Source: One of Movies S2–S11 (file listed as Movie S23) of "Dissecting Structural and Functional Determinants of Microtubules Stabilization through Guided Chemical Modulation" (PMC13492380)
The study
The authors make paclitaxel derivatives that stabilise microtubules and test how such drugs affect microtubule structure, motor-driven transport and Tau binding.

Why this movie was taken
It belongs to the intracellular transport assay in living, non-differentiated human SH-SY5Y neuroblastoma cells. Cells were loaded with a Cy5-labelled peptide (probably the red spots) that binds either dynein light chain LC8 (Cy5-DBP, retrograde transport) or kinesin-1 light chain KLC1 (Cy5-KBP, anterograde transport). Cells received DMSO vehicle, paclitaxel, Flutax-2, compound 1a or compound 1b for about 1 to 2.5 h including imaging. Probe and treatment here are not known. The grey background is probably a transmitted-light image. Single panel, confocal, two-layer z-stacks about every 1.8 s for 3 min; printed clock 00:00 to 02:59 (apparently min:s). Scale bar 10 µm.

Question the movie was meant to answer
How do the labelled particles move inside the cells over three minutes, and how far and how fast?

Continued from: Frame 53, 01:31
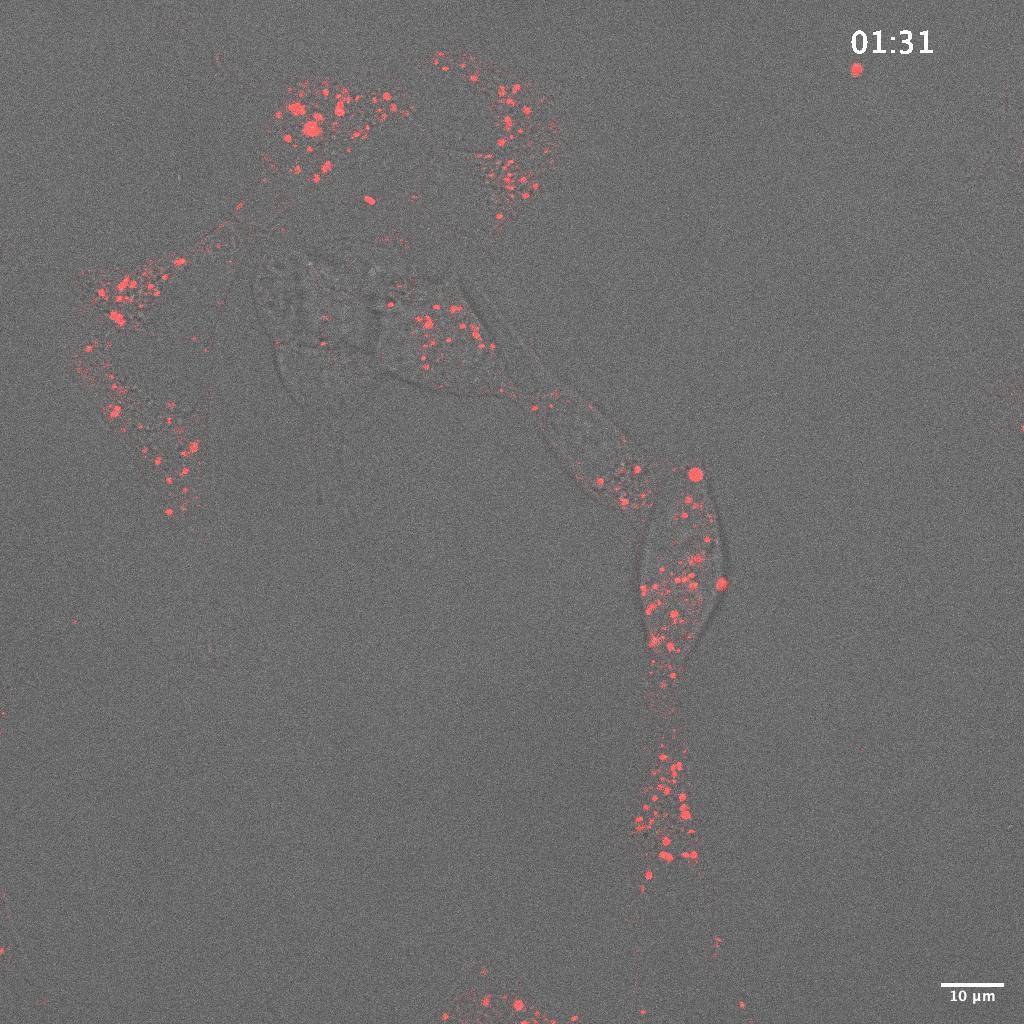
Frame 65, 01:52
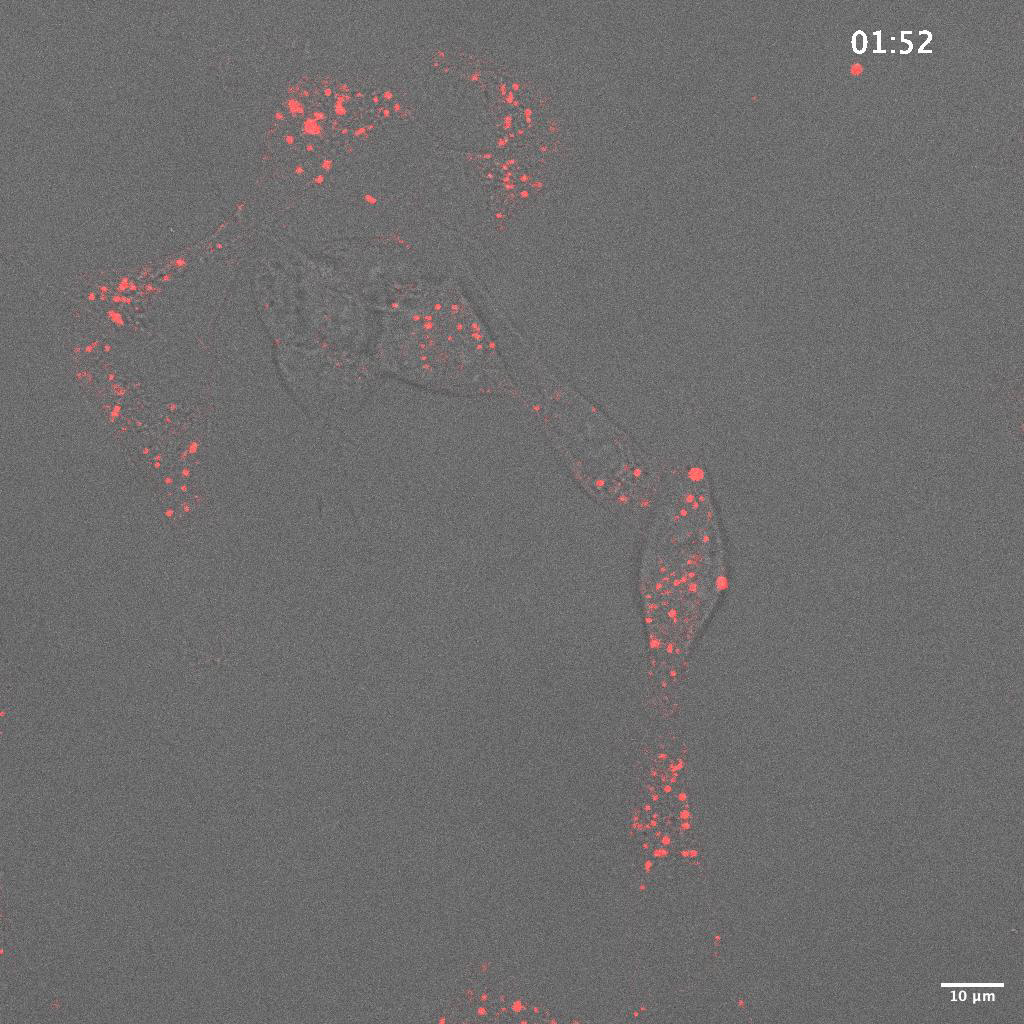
Cargo in the far process spends most of this interval paused, then makes one more short step toward the body. The brighter of the two outermost particles holds its place until about 01:47. By 01:49 its spot shows two lobes, so it was sharing the place with a smaller particle, probably the third one it had reached. By 01:52 the spot sits about 1.8 µm farther inward, still elongated, so both may have shifted. The dimmer outermost partner stays within about a third of a micrometre. A step near 0.5 µm/s after nearly 20 s of rest fits motors pulling free of a brief hold. With the previous inward step it extends the bias toward the body, though two steps cannot identify dynein.

The main group behind keeps its larger particles in place, and I can follow none across the sparse gap to the elongated cell. The two populations therefore exchange little traceable cargo here, whether because they belong to separate cells or because transport between them is rare.

In the elongated cell, the large tip and side particles remain in place. Smaller ones brighten, fade or shift locally, partly perhaps through focus, without a clear run.

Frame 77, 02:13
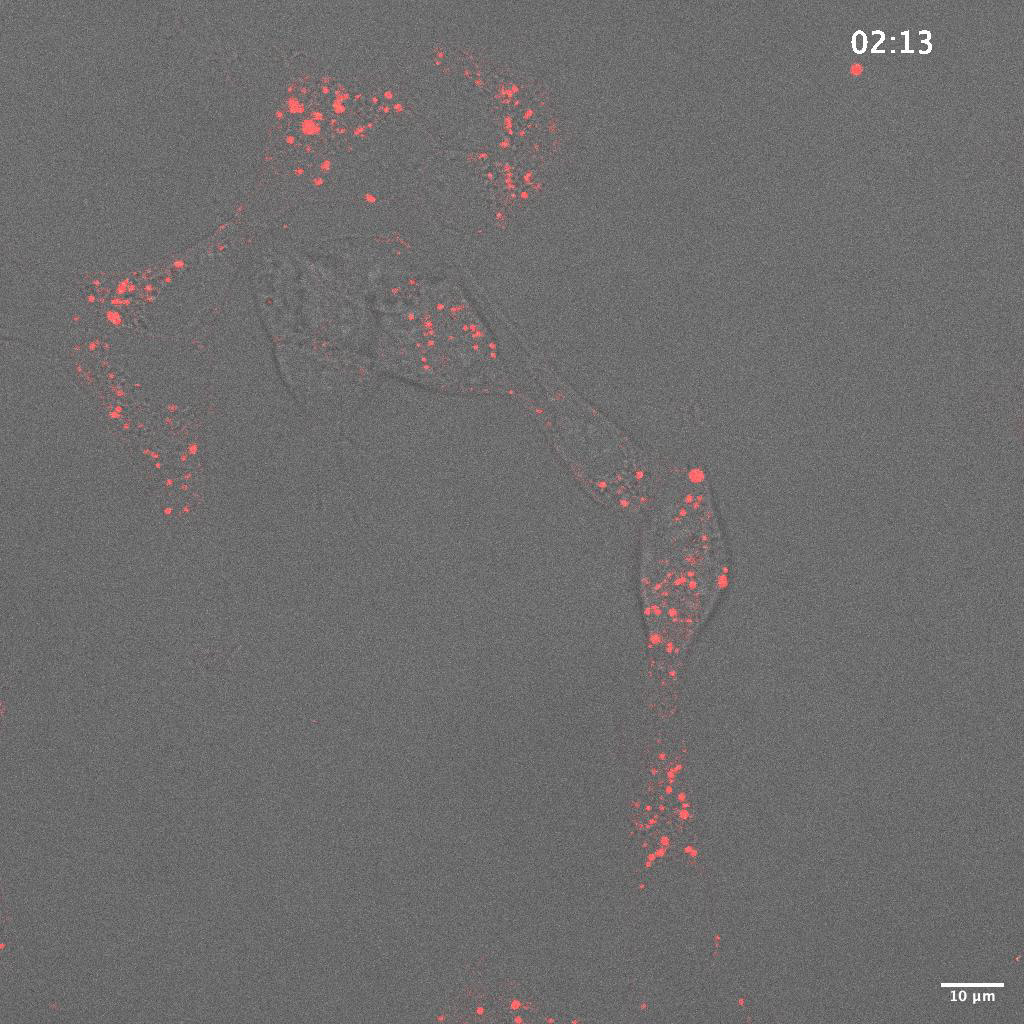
The far process holds its dimmer particle still, but its brighter cargo keeps creeping inward. The elongated spot resolves at about 02:03 into two: the brighter particle, judged by intensity, and a smaller companion that slips back by about half a micrometre before following. By 02:13 the brighter one is about 1 µm farther toward the body and has joined the row of cargo at the far edge of the main group. The companion sits at the group's edge, about 3.5 µm inward of the dimmer particle. A third meeting here thus ends in separation, which again favours docking over fusion. Creep this slow could be a motor pulling against crowded neighbours as well as passive settling.

Within the group, two larger particles along one side, roughly 2 µm apart, close up to about 1 µm by 01:56 and then look like one bright spot beside small neighbours. Docking or overlap is likelier than fusion, given the pairs that separated.

In the elongated cell, a bright spot gathers along one side by about 02:00 and resolves by 02:08 into two touching particles; one dims while the other remains. At the opposite side, a second, small particle appears beside the large side cargo by about 02:06 and stays there, either docking or coming into focus. The tip cargo stays anchored, so motion remains mostly local, with directed runs rare.

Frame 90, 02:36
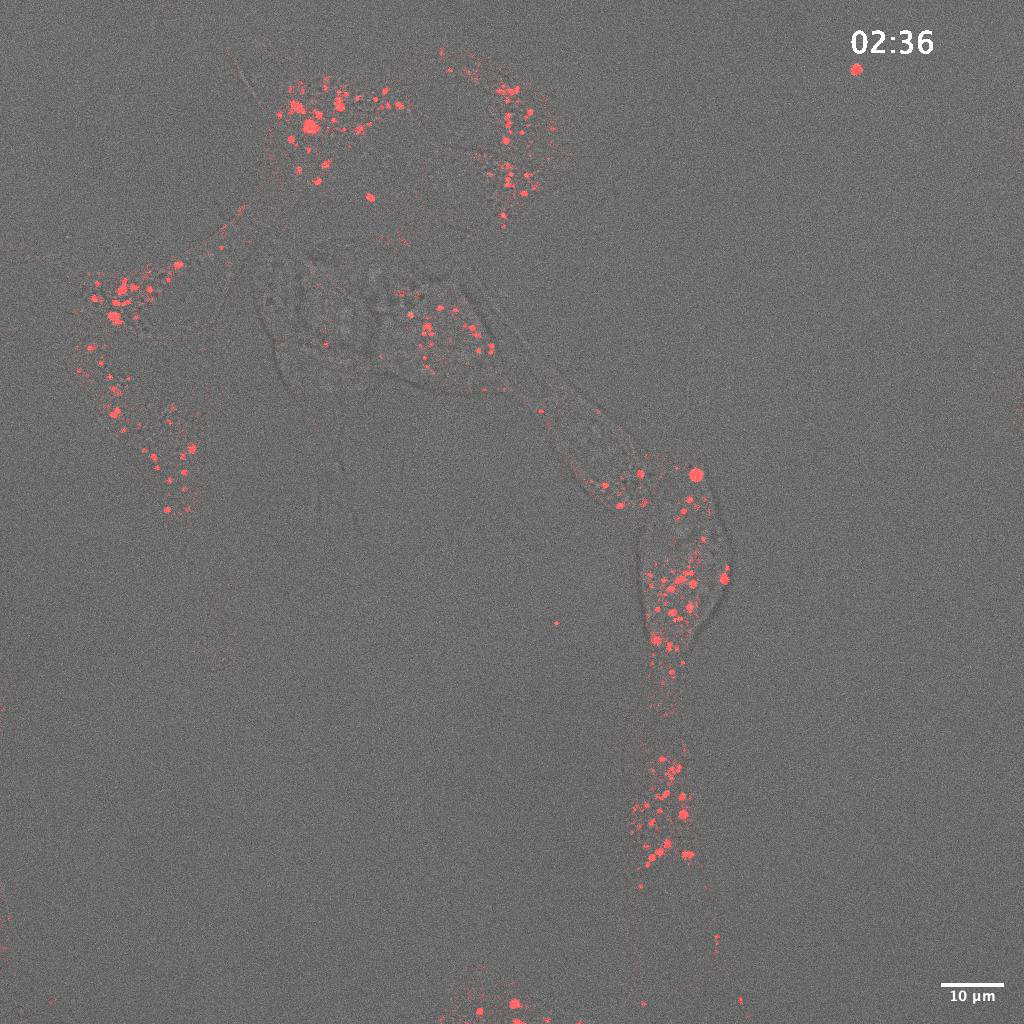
Most visible cargo stays paused. In the far process, the dimmer outermost particle has held its place for about a minute, and the small companion at the group's edge, about 3.5 µm inward, has kept still since about 02:15. The brighter particle beside it drifts about 1 µm back out by 02:29 and partly inward again by 02:36, always touching the row, so it jostles among its neighbours rather than running. These holds outlast the nearly 20 s rest that ended in a step earlier, so docking, tethering or crowding looks likelier than brief detachment. Still, a long pause need not mean that motors have let go: Rab6A vesicles in other cells usually pause with motors still engaged (PMC12937800). The larger particles of the group shift by only about half a micrometre.

In the elongated cell, the large tip and side particles stay in place, and the side cargo keeps its small neighbour. The crowded cluster reshuffles, and some bright particles along one edge fade by about 02:31. One of the pair that gathered there earlier persists within about 1 µm of that site, so the accumulation did not simply vanish. Even these long pauses cannot be attributed to a drug without the matching vehicle control.

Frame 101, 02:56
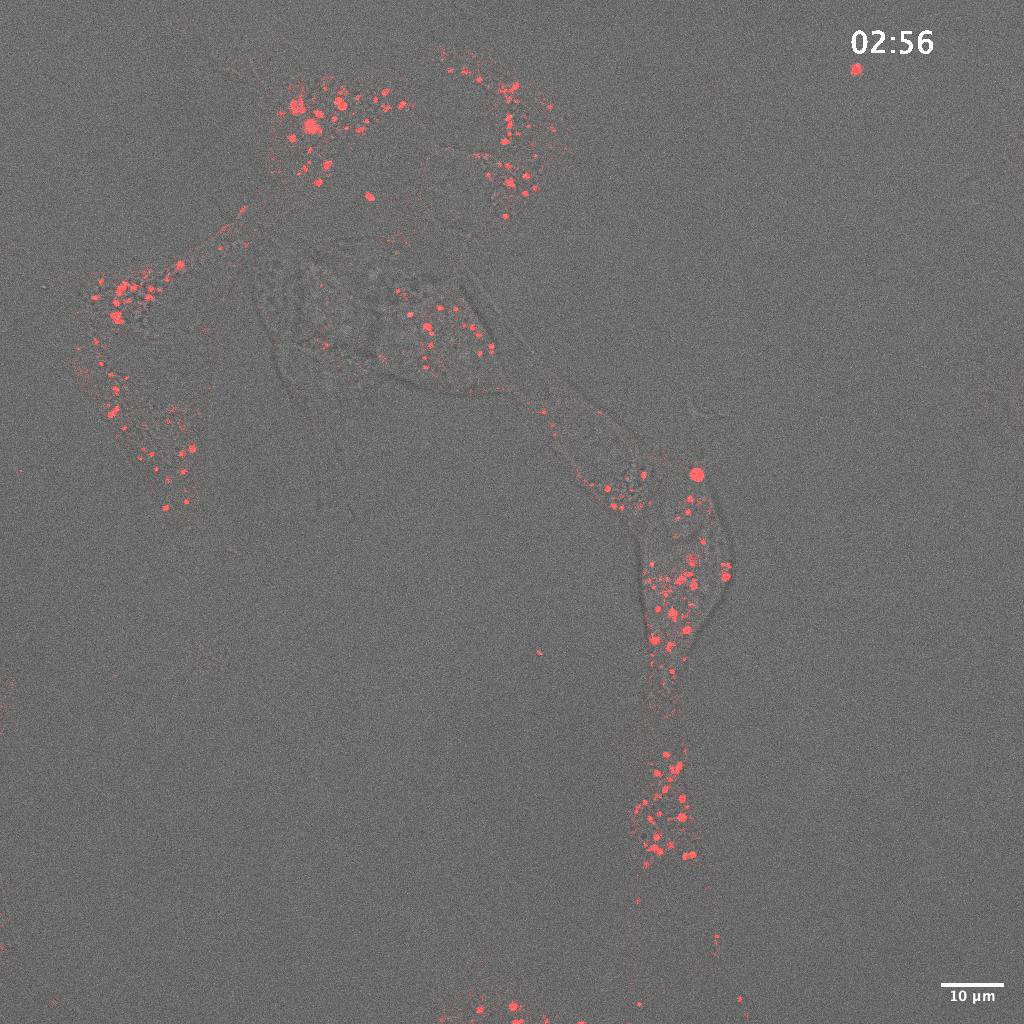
Directed motion resumes briefly at two places. In the far process, the dimmer, outermost particle lets go at about 02:42 after more than a minute at rest, moves about 2.7 µm outward by 02:50 at about 0.3 µm/s, and stops again. Over nearly the same seconds a particle in the neighbouring cell farthest up the chain, still until about 02:41, runs about 3.3 µm out of its crowd toward the cell's outer edge by 02:48, near 0.5 µm/s, and then holds. In the far process, the small companion keeps its place at the group's edge, so the cell released one cargo rather than shifting the whole process. I favoured docking or tethering for that long pause, but any such hold was reversible. The outward shift also weakens the inward bias, and fits opposing motors or mixed microtubule polarity.

The row at the group's edge rearranges: the brighter particle moves about 1 µm inward by 02:43 and merges into it, and after about 02:52 one particle begins to leave the row toward the body. Nearby, a bright spot resolves by about 02:40 into two touching particles. The elongated cell's side cargo and its small neighbour are now two clear lobes, probably at least two docked organelles. The tip particle stays anchored.

A lone speck outside the visible cells reappears about 7 µm away, probably by diffusion in the medium, so displacement alone does not prove motor transport.

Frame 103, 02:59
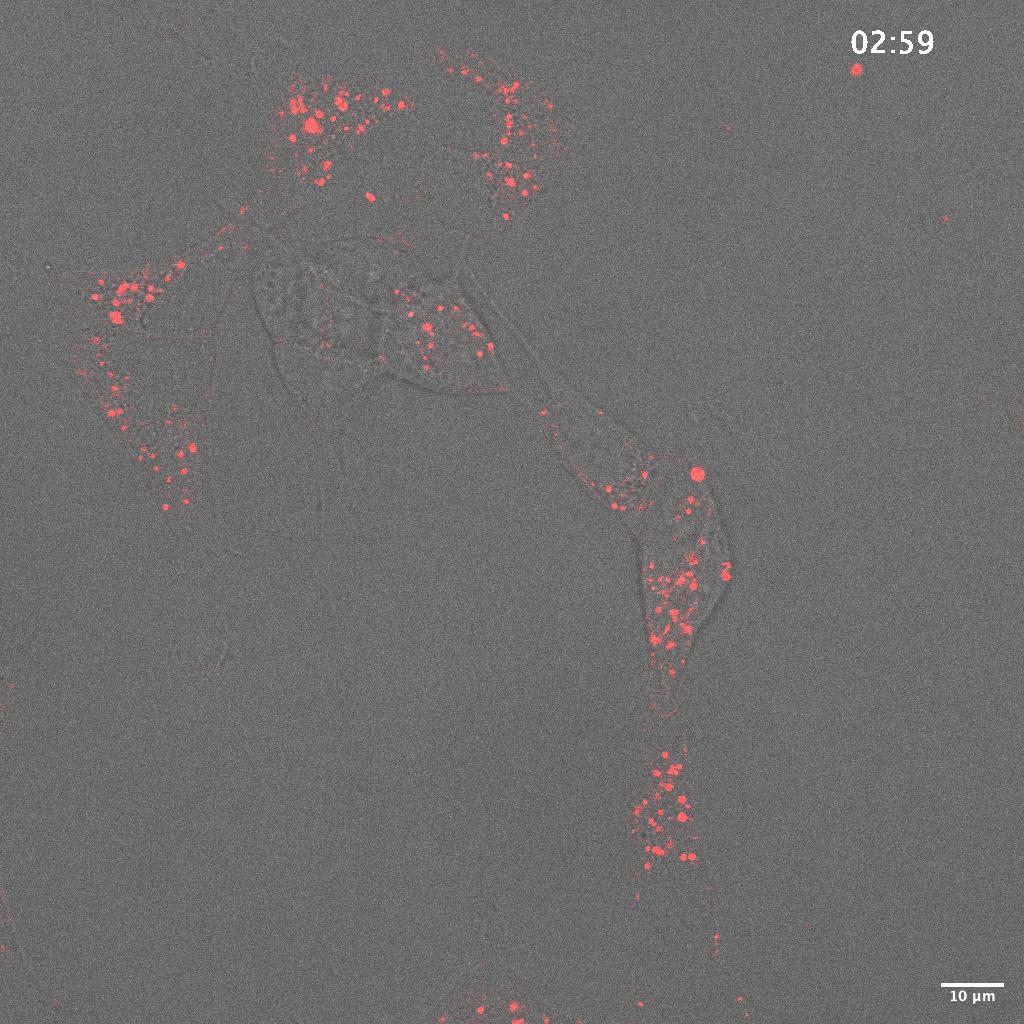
The cells finish as they spent most of the three minutes, with nearly all visible cargo held locally. In the far process, the dimmer particle slips back a little under 1 µm toward the body after its late outward step, while the small companion stays at the group's edge. So the release did not become a sustained run, and the slip is small enough to be passive recoil as well as opposing motor pull. One cargo does keep moving: the particle that began leaving the row goes another 1.3 µm inward, making about 2.6 µm since about 02:52, near 0.4 µm/s. The elongated cell keeps its tip particle and two-lobed side cargo in place, which supports docked organelles over a brief refocusing effect, while smaller cargo in its body only reshuffles.

Outside the cells, the speck jumps another 2–3 µm in under 2 s, then is lost from view, as expected for free diffusion. That contrast suggests, though one speck cannot prove, that the cytoplasm's confinement helps keep the cargo still.

Overall, brighter particles that could be linked between frames moved a median of only about 0.3 µm in 16 s. The clearest motion was rare runs of about 1.5–5 µm at roughly 0.3–0.8 µm/s, in both directions. With probe and treatment only inferred, this cannot be assigned to one motor or drug.

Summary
These SH-SY5Y cells carry the Cy5 peptide in discrete particles, probably vesicles or clusters, which motors can pull along microtubules while tethering, crowding and opposing motors hold them back. Holding dominated for the whole movie. The large particle at the elongated cell's tip shifted by less than about 1 µm from 00:00 to 02:59, while most smaller cargo in its body reshuffled locally.

The clearest transport was in and beside a probable narrow process beyond that cell. One particle left its neighbour and ran about 2.6 µm outward by 00:35, then stalled and met the outermost one by 00:58. The pair moved apart in opposite directions by 01:05, met again by 01:21, and was apart by 01:29. The brighter particle stepped toward the body until 01:52, then crept into the row at the edge of the main group. The dimmer one rested for over a minute, stepped outward at 02:42–02:50 and slipped back. A small particle made the longest run, over 5 µm inward through the group between about 01:12 and 01:24. Runs also occurred elsewhere: about 3.7 µm along one side of the elongated cell (00:51–00:56) and 3.3 µm in a neighbouring cell (02:41–02:48). This stop-and-go pattern fits motors pulling briefly, perhaps with opposing motors or mixed microtubule polarity. Pausing cargo need not have lost its motors (PMC12937800). Focus changes make some appearances and disappearances unreliable.

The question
The movie answers this partly. Brighter particles that could be linked between frames moved a median of about 0.3 µm in 16 s; nine in ten of these displacements were under 0.8 µm and fewer than 1% exceeded 2 µm. The few clear runs and steps covered about 1.5–5 µm at roughly 0.3–0.8 µm/s, in both directions, separated by pauses from seconds to more than a minute.

Crowding limited tracking in the cell bodies, and fast or dim particles are under-counted. The order of the paper's files suggests Cy5-DBP with compound 1a, for which the authors report no significant effect; with this probe only paclitaxel reduced displacement. A second cell movie, by the same ordering its vehicle control, gave somewhat larger displacements (median about 0.5 µm in 16 s). One field each, with different cells, brightness and spot number, cannot show a drug effect, and the movie cannot identify the motor.

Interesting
First, the cargo at the elongated cell's side edge changes from a faint, diffuse spot at 00:00 to a compact bright one by about 01:31. A small second particle joins it by about 02:06 and stays, and the main spot's centre shifts about 1.3 µm in all, so my word "anchored" was too strong. It could be a docking site where organelles gather. Confidence is low, since the early diffuse look suggests focus, and material on the cell surface could look similar. Full z-stacks with membrane and late-endosome markers would test this.

Second, particles in the far process met and separated at least three times, twice as the same pair and once when the brighter one shared a place with a small companion from about 01:31 to 02:03. They may pause at a shared tether or microtubule end without fusing. Confidence is moderate for non-fusion and low for the cause. Faster imaging with labelled microtubules and two-colour cargo could tell.

Third, the vacuole-bearing cell region holds far fewer particles than adjacent regions throughout. This could reflect unequal peptide uptake, or organelles that exclude or do not retain it. Confidence is low, because focal depth may contribute. Whole-cell volumes and an independent endocytic tracer would separate uptake from distribution.

